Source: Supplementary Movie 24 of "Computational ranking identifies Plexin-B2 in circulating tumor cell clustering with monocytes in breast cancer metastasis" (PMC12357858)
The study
The authors ask whether the transmembrane protein Plexin-B2 (PLXNB2) on breast cancer cells, and its semaphorin ligands on tumour or immune cells, have any role in how tumour cells associate with each other and with white blood cells. They use knockdown and knockout cells in suspension assays, and mice.

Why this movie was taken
It is one of four conditions pairing control or PLXNB2-knockout tumour cells with monocytes given control or SEMA4A siRNA. Here, control MDA-MB-231 cells (human triple-negative breast cancer, PLXNB2 present) are mixed with THP1 human monocytic cells transfected with siRNA against SEMA4A. The companion assays label tumour cells green (L2G, luciferase-eGFP) and THP1 cells yellow; the same colours appear here. The heterotypic assay mixes tumour and immune cells 1:4 in non-adhesive PolyHema-coated flat-bottom wells, imaged in an IncuCyte. Single panel, six frames; no clock is printed and the frame interval is not stated. Scale bar 300 µm; field 1.70 x 1.27 mm.

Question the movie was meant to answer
How are the green and yellow cells arranged relative to each other over time, and does their grouping change when the monocytes have reduced SEMA4A?

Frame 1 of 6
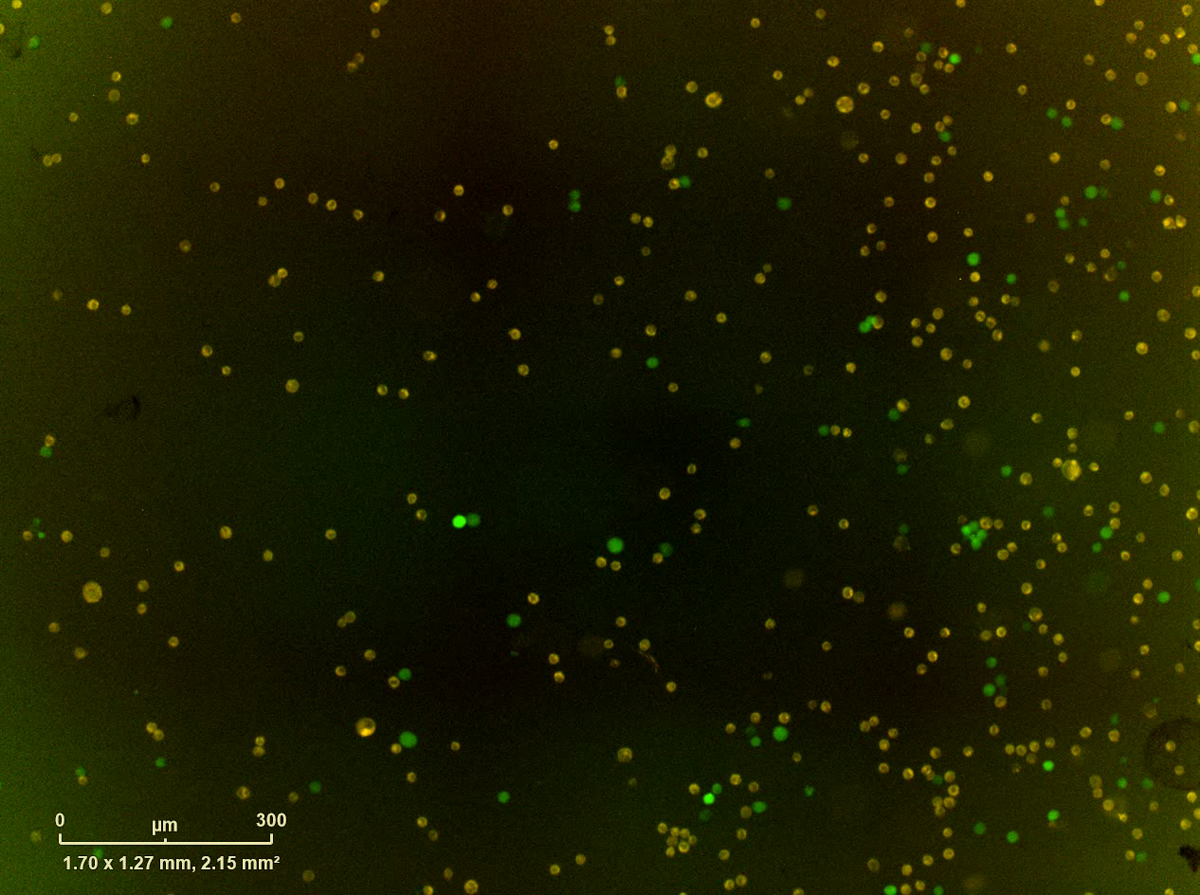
The system is a suspension of two human cell types that can hold on only to each other, because the PolyHema coating denies them a substrate. MDA-MB-231 tumour cells carry the GFP reporter and retain PLXNB2, a transmembrane receptor known to bind class 4 semaphorins. THP1 monocytic cells carry the second label and were given siRNA against SEMA4A, one of those ligands, although the movie does not show how far the protein fell. Cells must first meet by settling and drifting, after which surface receptors and adhesion molecules decide whether they stay together. The experiment probes whether mixed contacts still form when the monocytes present less SEMA4A to PLXNB2; tumour cells may also carry semaphorins, so tumour–tumour contact could persist.

At this point the population is largely dispersed. Most cells are round and single, and monocytes clearly outnumber tumour cells, broadly as expected from 1:4 mixing. Cells are unevenly distributed, probably through seeding or settling, so crowded regions offer more chance encounters. A few tumour doublets and one compact tumour group already exist, the latter with monocytes beside it, and some mixed pairs touch. These could be early adhesion, incomplete dissociation or mere proximity; only persistence can separate them.

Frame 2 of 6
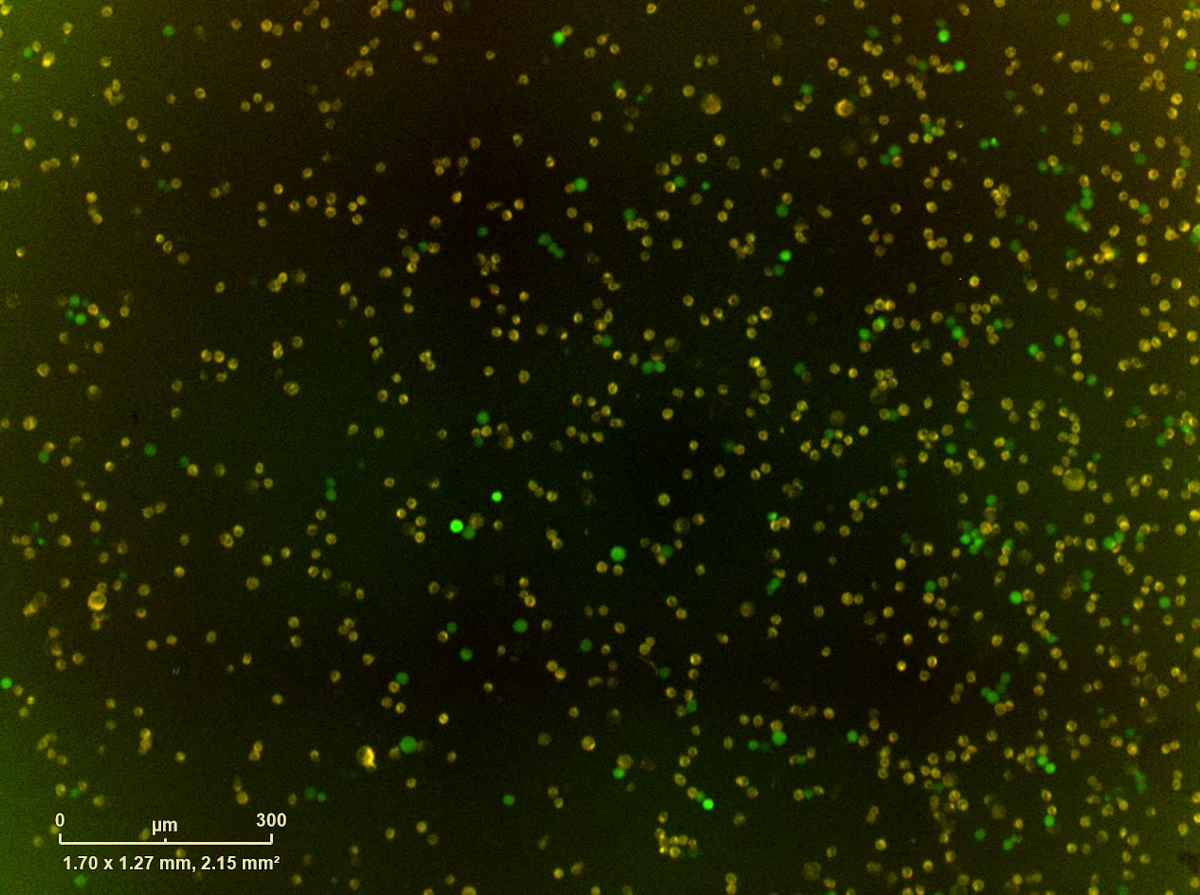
Settling now dominates: many more monocytes and tumour cells have come to lie near the well floor, probably sinking from the medium above. Numbers rise across the whole field, including places that were empty, which fits arrival better than division. The monocytes, still the majority, are mostly round singles, pairs or short loose chains, and crowding alone would bring many into contact.

Some associations have lasted. The compact tumour group has kept its place and cohesion with monocytes still at its edge, and a bright tumour cell still has its dimmer partner, now with a monocyte beside them. This supports real tumour–tumour adhesion in PLXNB2-bearing cells, though it does not identify the molecules. Further small tumour groups and mixed pairs have appeared; whether they assembled here or settled already joined cannot be told. Monocytes with SEMA4A siRNA can therefore lie against tumour cells, but proximity does not yet show bonding, and no large mixed aggregate has formed.

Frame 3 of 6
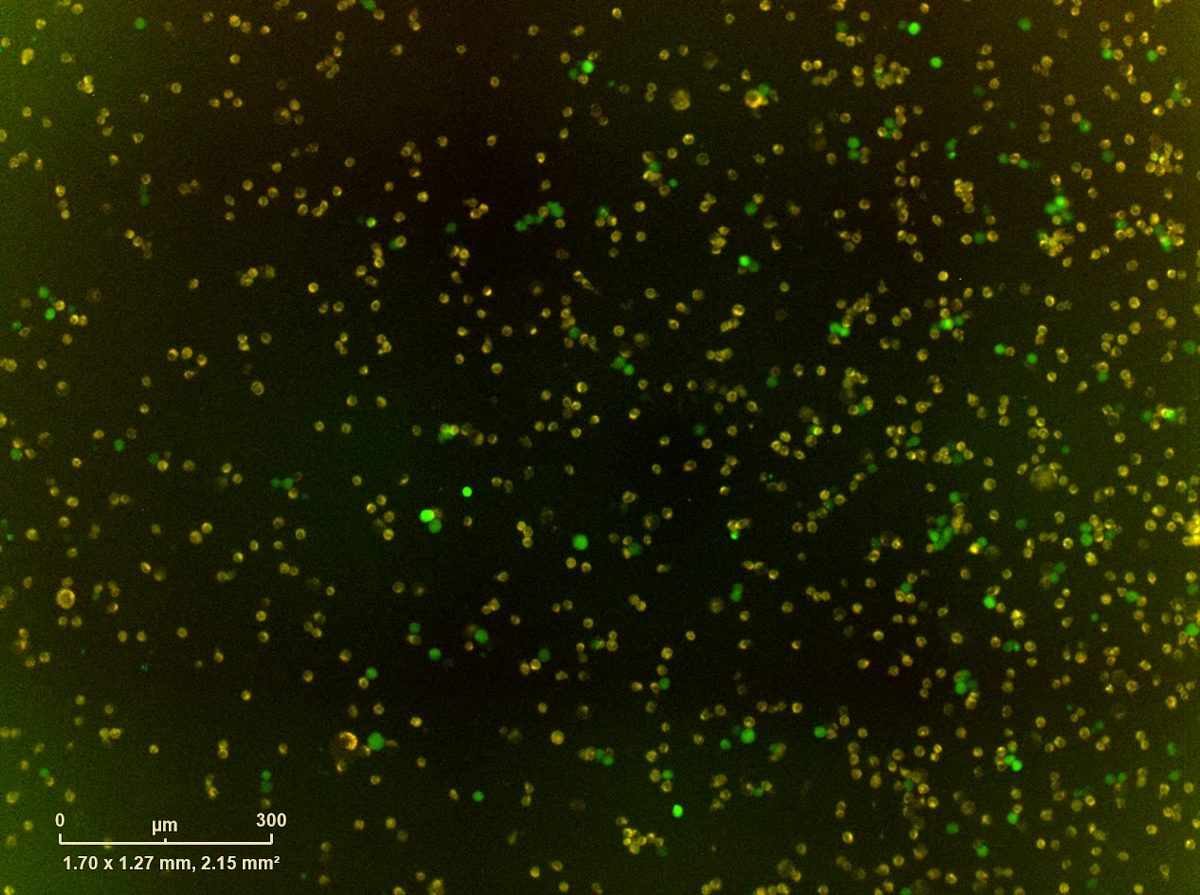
Local aggregation now takes over from settling: cell numbers are roughly steady, while the share of labelled area in clumps of four or more cells rises from about 3% to 12%, against about 2% expected if the same cells were scattered at random. Crowding alone therefore no longer explains the grouping. The whole population has moved together by about 44 µm, which is drift or a field offset, so only changes in spacing between cells count.

Tumour cells are pulling together. A loose tumour string has become a compact knot, and two separated sets of tumour cells now meet in a chain with a monocyte at the junction. Contacts that strengthen after touching, probably through receptors recruited to the contact and cortical tension, would give this compaction.

Monocytes are clustering too. Scattered monocytes beside that knot have condensed around a dim tumour cell that was already among them, and a loose monocyte-only group nearby has tightened. THP1 cells can probably self-associate, so such groups need not involve tumour cells. The bright tumour doublet still holds its monocyte, now tucked partly over or under the brighter cell, so this mixed contact has lasted. SEMA4A siRNA has not abolished association, yet most monocytes remain single or loosely paired.

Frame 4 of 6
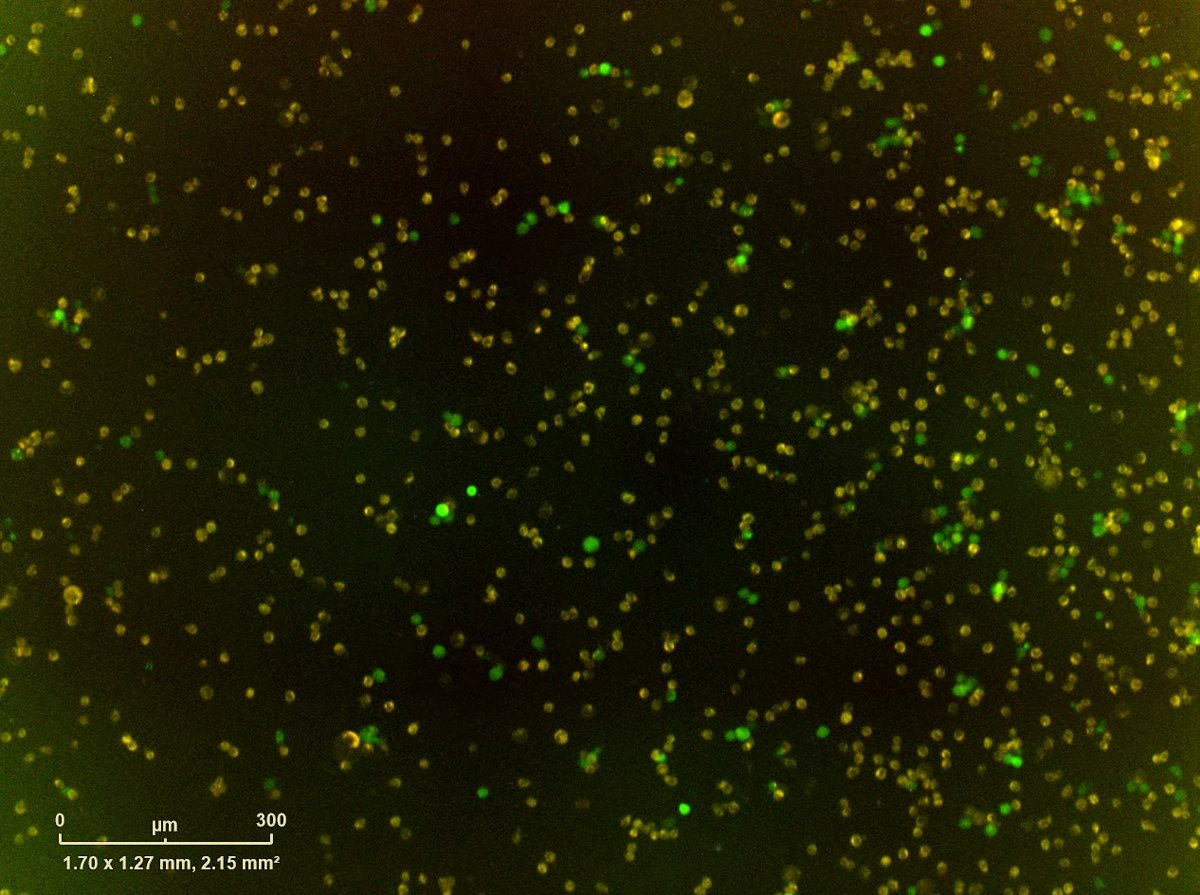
Tumour–tumour contacts are now consolidating, while monocyte contacts remain changeable. The tumour knot in the crowded region has stayed compact and now has monocytes along its edge. On the opposite side of the field, separate tumour cells have drawn into a tight mixed group. The bright tumour doublet has become a trio: a dimmer third tumour cell now sits against it, and its monocyte is still tucked at the edge, so that mixed contact has now lasted from frame 2.

Some monocyte clumps behave differently: the one beside the tumour knot has opened into a loose chain, and the monocyte-only group has spread into looser cells. This suggests weak, reversible THP1 self-adhesion, probably with too little contact reinforcement to resist drift or active shape changes. The tumour chain that had a monocyte at its junction has split again, so its two halves were probably only close.

Overall, gain outweighs loss: the share of labelled area in clumps of four or more cells creeps up, from about 12% to 15%, and many of these clumps contain tumour cells. Despite SEMA4A siRNA, monocytes still gather at tumour cores, through residual SEMA4A, other adhesion pairs or crowding; the companion conditions are needed to judge any reduction. Most monocytes remain dispersed.

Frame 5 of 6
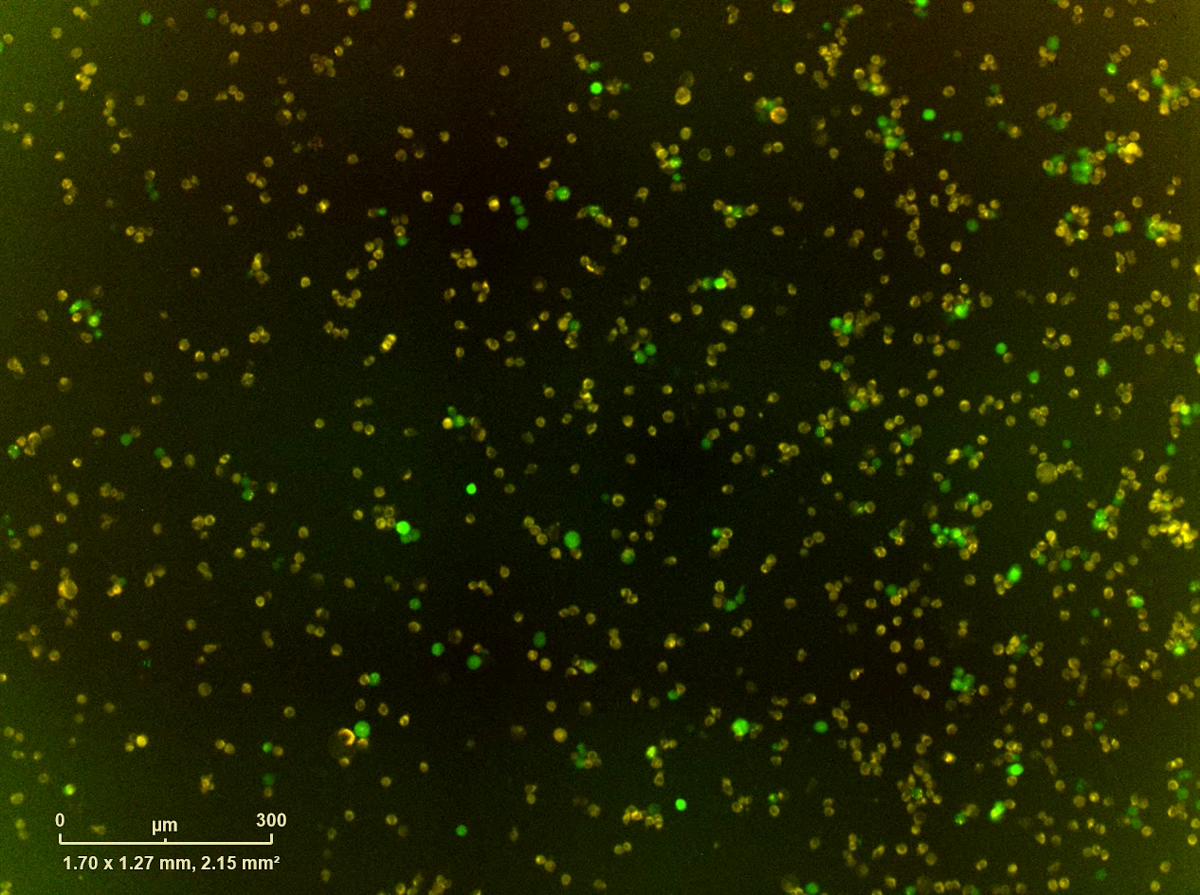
Mixed clusters are still growing, but by exchanging partners: small groups merge, while some tumour–monocyte contacts break. In the crowded region, the compact tumour knot has moved away from the monocyte chain beside it and now lies between a tumour pair and another monocyte clump. It still carries monocytes along its own edge, although they cannot be identified as the same cells. The apparent bridge to its new neighbours could be adhesion or crowding. The monocytes left behind have probably regathered into a ring around faint tumour signal.

Elsewhere, the bright tumour trio has travelled about 60 µm intact to a nearly stationary monocyte group. A single tumour cell close by moved only about 3 µm, so uniform drift cannot explain the new contact; local flow or cell activity could. The monocyte it carried can no longer be made out, lost or hidden by overlap. The mixed group on the opposite side has loosened but stayed together. A monocyte-rich clump has also enlarged near the crowded edge, perhaps partly by arrival from outside.

Tumour–tumour cohesion thus outlasts several mixed contacts, while the share of labelled area in clumps of four or more cells reaches about 19%, with about 3% expected by chance. SEMA4A siRNA permits mixed association; this condition alone cannot show whether it weakens it.

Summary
With PolyHema denying cells a substrate, tumour cells and monocytes meet by settling, drift and perhaps their own activity, and surface adhesion then decides which contacts last. No clock or interval is given, so times are frame numbers; frame 6 repeats frame 5, leaving five time points. In frame 1 most cells were single, with about five monocytes per tumour cell, one compact tumour group and a few pairs. By frame 2 visible cells had roughly doubled by settling, yet grouping was no more than chance. From frame 3 local aggregation took over: a tumour string compacted into a knot, and monocytes condensed into clumps. In frame 4 some monocyte clumps opened and a tumour chain split, while the knot stayed compact and a bright tumour doublet gained a third cell. In frame 5 the knot left one monocyte group for another, and the trio joined monocytes. The share of labelled area in clumps of four or more cells rose from about 3% (frame 2) to 19% (frame 5), against 2–3% expected from random scatter. Tumour contacts, probably reinforced by receptor recruitment and cortical tension, often outlasted mixed or monocyte contacts. Many monocytes remained single or in small groups, and no field-spanning aggregate formed.

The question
Partly answered. Control tumour cells and SEMA4A-siRNA monocytes changed from a dispersed mixture (frame 1) to scattered small mixed clusters, typically a few tumour cells with monocytes along their edges (frames 3–5), beside monocyte-only groups and many singles. SEMA4A siRNA therefore did not abolish mixed association. The companion movies suggest that it weakened it: by frame 5 clumps of four or more held about 47% of labelled area with control-siRNA monocytes (Movie 23), 19% here, and 4% and 12% with PLXNB2-knockout tumour cells and control- or SEMA4A-siRNA monocytes (Movies 25 and 26). Only the control-siRNA well built large mixed aggregates. That well also held about half as many cells again at frame 2, so it offered more collisions, and each condition is one field; the ordering is suggestive, not proof. Density-matched replicates, frame times and a measure of knockdown are needed. The knockout wells show no further fall with SEMA4A siRNA, which is compatible with SEMA4A acting through PLXNB2.

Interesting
First, a few bodies carrying the monocyte label are about twice the usual 18 µm width. One, about 30 µm across in frame 1 with label concentrated on one side, becomes a bright crescent on a larger, very faint disc in frames 3–5, next to a tumour cell. Progressive swelling or lysis of a dying monocyte fits best; a large vacuole or an enclosed cell is possible. The change is clear, the cause uncertain; viability, membrane and DNA dyes would help.

Second, isolated monocytes grow less round from frame 1 to frame 5 in all four conditions, so this shape change does not depend on SEMA4A or PLXNB2. It could be polarisation, blebbing or stress, with some unresolved pairs included; phase contrast and an actin reporter would tell.

Third, a tumour trio moved about 60 µm between frames 4 and 5 to join monocytes, while a nearby single tumour cell moved about 3 µm. Relative movement is certain; attraction is only a guess. Faster imaging with inert beads, plus actomyosin or chemokine-receptor inhibitors, could distinguish flow from cell-driven motion.

